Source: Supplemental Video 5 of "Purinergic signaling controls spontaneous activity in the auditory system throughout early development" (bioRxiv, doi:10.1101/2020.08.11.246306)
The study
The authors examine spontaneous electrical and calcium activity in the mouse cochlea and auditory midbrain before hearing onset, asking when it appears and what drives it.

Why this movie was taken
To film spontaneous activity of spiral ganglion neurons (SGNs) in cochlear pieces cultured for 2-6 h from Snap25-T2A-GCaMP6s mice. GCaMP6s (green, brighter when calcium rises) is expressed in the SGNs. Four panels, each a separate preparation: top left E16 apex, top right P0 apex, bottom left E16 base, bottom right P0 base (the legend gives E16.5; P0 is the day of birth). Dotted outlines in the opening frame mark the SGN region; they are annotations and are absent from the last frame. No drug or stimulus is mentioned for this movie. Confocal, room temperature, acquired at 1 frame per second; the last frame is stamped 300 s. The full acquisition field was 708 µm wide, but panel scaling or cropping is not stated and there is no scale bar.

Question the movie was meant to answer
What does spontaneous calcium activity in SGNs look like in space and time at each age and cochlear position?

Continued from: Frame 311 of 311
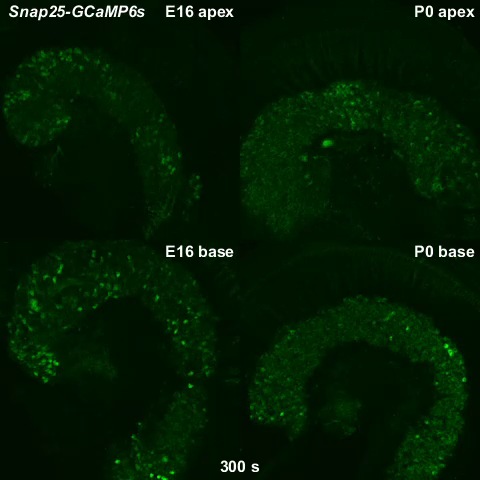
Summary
Before hearing onset, SGNs fire without sound. In prehearing cochleae, supporting-cell ATP release acting on P2RY1 is known to excite hair cells [PMC7015667], whose glutamate drives neighbouring SGNs together. The P0 basal ganglion behaves as this predicts: separate stretches burst in turn, each for several seconds to over ten. The shoulder, near end and tip fired from 5 s, the far stretch at 55-79 s, mid-turn weakly at 85-88 s, the flank at 93-104 s and, shifted toward mid-turn, at 139-150 s. Mid-turn fired at 157-166 s and partly again at 171-180 s, the near end at 194-205 s, near end, shoulder and tip at 229-258 s, and the flank, far stretch and tip at 260-275 s. Where visible, endings and radial fibres rose with the facing somata, usually within the same second, and faded first, probably because drive stopped while somatic calcium and GCaMP6s decayed slowly. P0 apical groups were smaller and fewer (near the start, 30, 59, 134-154, 208-222, 227-240, 272-286 and from 293 s), though the 142 and 232 s events were dense. E16 ganglia kept largely stable mosaics with isolated transients and a few small co-active groups.

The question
Largely answered for these four pieces. At P0, local, radially aligned groups fire intermittently at varying sites, with quiet gaps and some single-cell events; clear activity covered more than 1% of the panel area in 227 of 300 s in the base, 51 s in the apex and never at E16. At E16, roughly four in five bright somata vary by less than 30%, but some neighbours do act together: 10-16 somata in the base at 95-109 s, a fainter basal group at 202-208 s, and tight apical clumps at 137 and 172 s, all without lit fibres. One preparation per condition and five minutes cannot establish rates. No blocker was used here; in companion P0 basal recordings (Supplemental Videos 6 and 7) the group bursts seen at baseline are absent with the glutamate receptor blockers CNQX/CPP or with the P2RY1 blocker MRS2500. That supports the inferred hair-cell and supporting-cell drive at P0, not at E16.

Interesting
1. Mid-turn fibres rose again at 171 s after falling to about a third of their peak, but only the flank-side half of the group joined. Neighbouring hair-cell patches may act together or separately. I am confident of the pattern, less of the cause. Simultaneous calcium imaging of hair cells, supporting cells and SGNs would test it.

2. The near-end tip peaked last in all three bursts on that side, but the bursts did not share a starting point: the first began at the shoulder (5 s) and reached the near end at 7 s, while the third began in the near end (229 s) and reached the shoulder about 2 s later. Drive can therefore spread either way along the epithelium. The tip's late peak may reflect slow spread or a separate source, and its endings are out of view. Longer, wider recordings would test this, and gap-junction blockers the mechanism.

3. Most bright E16 somata barely changed for 300 s, yet a patch of E16 basal neighbours rose together at 95-109 s. The steady cells may have high resting calcium, more indicator or poor health; I cannot choose. Calcium calibration, such as saturating with ionomycin, and viability and subtype staining would separate these. Glutamate receptor and P2RY1 blockers at E16 could test whether the small groups are already synaptically driven.

